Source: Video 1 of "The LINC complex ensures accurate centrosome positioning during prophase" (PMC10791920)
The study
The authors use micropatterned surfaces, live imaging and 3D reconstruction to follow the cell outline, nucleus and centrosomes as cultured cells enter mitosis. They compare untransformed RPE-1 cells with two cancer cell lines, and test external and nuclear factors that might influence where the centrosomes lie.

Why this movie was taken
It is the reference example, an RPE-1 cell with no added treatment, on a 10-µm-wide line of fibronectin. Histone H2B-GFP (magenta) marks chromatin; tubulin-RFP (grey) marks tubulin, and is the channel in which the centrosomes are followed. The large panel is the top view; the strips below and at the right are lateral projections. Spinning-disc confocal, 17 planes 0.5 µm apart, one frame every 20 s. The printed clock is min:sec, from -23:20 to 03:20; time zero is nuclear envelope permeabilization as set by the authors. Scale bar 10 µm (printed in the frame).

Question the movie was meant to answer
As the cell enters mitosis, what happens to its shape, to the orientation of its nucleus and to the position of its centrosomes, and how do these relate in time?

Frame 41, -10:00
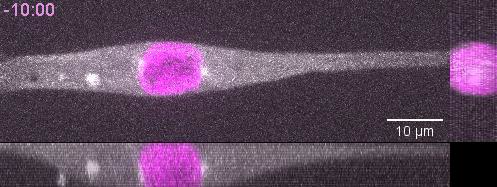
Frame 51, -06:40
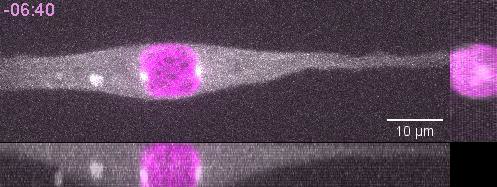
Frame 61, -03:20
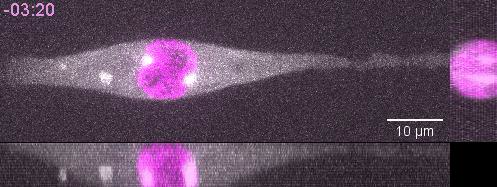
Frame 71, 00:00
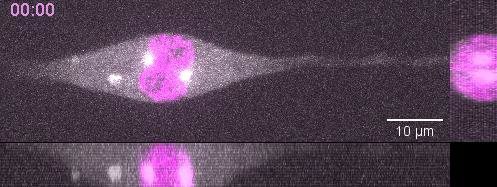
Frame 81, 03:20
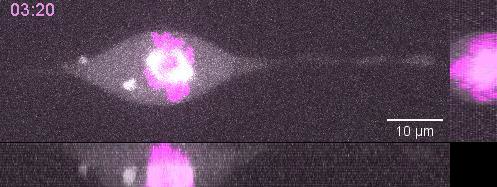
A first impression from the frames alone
The centrosomes remould the nucleus into two lobes while it still excludes tubulin. Shallow dents in the H2B outline appear beside the centrosome foci around -07:20 to -06:40. By -03:20 to -02:00 they have deepened into a waist between two lobes, while tubulin over the chromatin is still low. The dents therefore precede detectable leakage by several minutes. Dynein-driven invagination of the envelope in prophase is known from other cells. Here the deformation is large and two-sided, and it coincides with the nucleus becoming longest across the cell. My inference is that squeezing along the centrosome axis pushes nuclear volume sideways, so the centrosomes may help create the short nuclear axis they end up on rather than only finding it. A softening lamina, or the cell simply releasing lateral confinement, could do the same.

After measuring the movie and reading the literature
Centrosomes dent the nucleus before its envelope leaks
In one dividing human cell the two centrosomes sink into opposite sides of the nucleus a few minutes before its envelope leaks, but about half of the nucleus's shortening came before clear dents, so whether the dents help set its short axis stays untested.

What cannot be shown comes first. This movie has no envelope marker, no loss of microtubules or dynein, and a stack that cuts off the nucleus, so the cause of the dents and their role in setting the nuclear axis are untested. The correlation that could be tested went against a simple squeezing link.

What is seen, in one cell and at both of its centrosomes, is local denting of the nucleus before it leaks. The overlay exaggerates it: a simulated convex nucleus under the same tubulin looks equally dented in raw depth. In unsaturated pixels, however, a real hollow of 1.1-2.3 µm remains in frames 65-71, where simulation gives at most 0.5. Onset is between -06:00 and -04:00 depending on the measure. A right-side dent at about -07:40 to -06:40 is suggestive but within the largest earlier fluctuation. Tubulin begins to enter at about -01:40, so denting leads leakage by 2.3-4.3 min.

Did the dents make the short axis? By frame 48 the nucleus had done 54% of its shortening, before dents are secure. Steps in its width follow cell width (r 0.68-0.74) but not dent depth (r -0.25 to -0.44, interval spanning zero). Yet 71% of the widening runs alongside the dents, and slow trends in dents, width and cell width cannot be told apart. The authors' 3D plot of this same cell shows the nuclear long axis jumping from about 10 to 50 degrees at frames 46-49, while the centrosome line stays near the cell axis. So the nuclear axis turns more than the centrosomes do, around the time of the doubtful early dent. A late contribution remains possible.

Other movies were judged by eye: clear lobes in 2 of 5, possible in 1, absent or shallow in 2. Only 1 of 2 untreated RPE-1 cells shows them. In U2-OS the nucleus is notched without its axis turning across the cell before permeabilization. In the flat RPE-1 cell the centrosomes travel to a short axis that already exists.

The idea is in the source paper, as an untested alternative, with the waist visible in Fig 1A. HeLa cells with an envelope marker show two-pole invagination by centrosome pushing before breakdown. The dents are therefore ordinary. What is left is a one-cell timing argument against the dents being the whole cause. A lamin marker in 3D, with microtubules removed and with rounding blocked, would decide.

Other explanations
(a) Release of lateral confinement as the cell widens: leading account of the widening, about 55%. For: step correlation above. Against: inhibiting rounding (Y-27632, n=18; Rap1*, n=31) did not significantly change centrosome angle to the nuclear axis, though nuclear shape is not plotted there; the interval for r is wide, one cell.
(b) Glare from the white overlay: explains raw depth almost fully, not the unsaturated concavity. As full explanation 5%.
(c) Chromatin withdraws from an undented envelope: about 12%. Against: the tubulin-excluded area also looks bilobed by frames 61-65. Weak, because that outline was noisy when segmented (solidity 0.86-0.94 before the dents).
(d) Lamina softening permits the dents: not excluded. Lamin A depletion did not change centrosome angle (P=0.303); lobing is not scored.
(e) Rotation of the nucleus: the outline is nearly isotropic at frames 49-57, so reshaping fits better, but the stack cuts the nucleus off in z and a 3D rotation is not excluded.

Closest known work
Nearest opened: PMC10338514 (HeLa, Emerin-GFP and tubulin): 'wide and deep irreversible invaginations leading to NE breakdown due to centrosome pushing at two poles of the nucleus' (Video S9). Same two-sided denting before breakdown, with an envelope marker; differs in cell line and, in the passages read, does not address the short axis.
PMC10791920 (opened, source): same cell and the same idea as an untested hypothesis; no dent measurement.
PMC8014196 (opened): review; calls how the nucleus dictates the short-axis position an open question.
PMC13434721 (opened) and PMC7262599 (opened): no dent statement found by keyword.
PMC2850381: abstract only, BICD2-dynein tethers centrosomes. Nunes 2020 (PMC7521851): not in the open collection, so it could contain this.
Left as new: only the timing of dents against shortening, widening and leakage in one RPE-1 cell.

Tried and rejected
Raw dent depth and solidity as proof: a convex simulation reproduces the depth. Tubulin-shadow segmentation: noisy, used by eye only. Bounding-box extents first suggested about 70% of shortening before frame 48; the less noisy hull width gives 54%, which I now use. My first view that the dents at frames 49-51 were mostly glare is withdrawn: the right side exceeds simulation there, though not the largest baseline fluctuation. 3D volume: not possible from projections. V5, V6, V7 and V4 dents were judged by eye, not segmented.

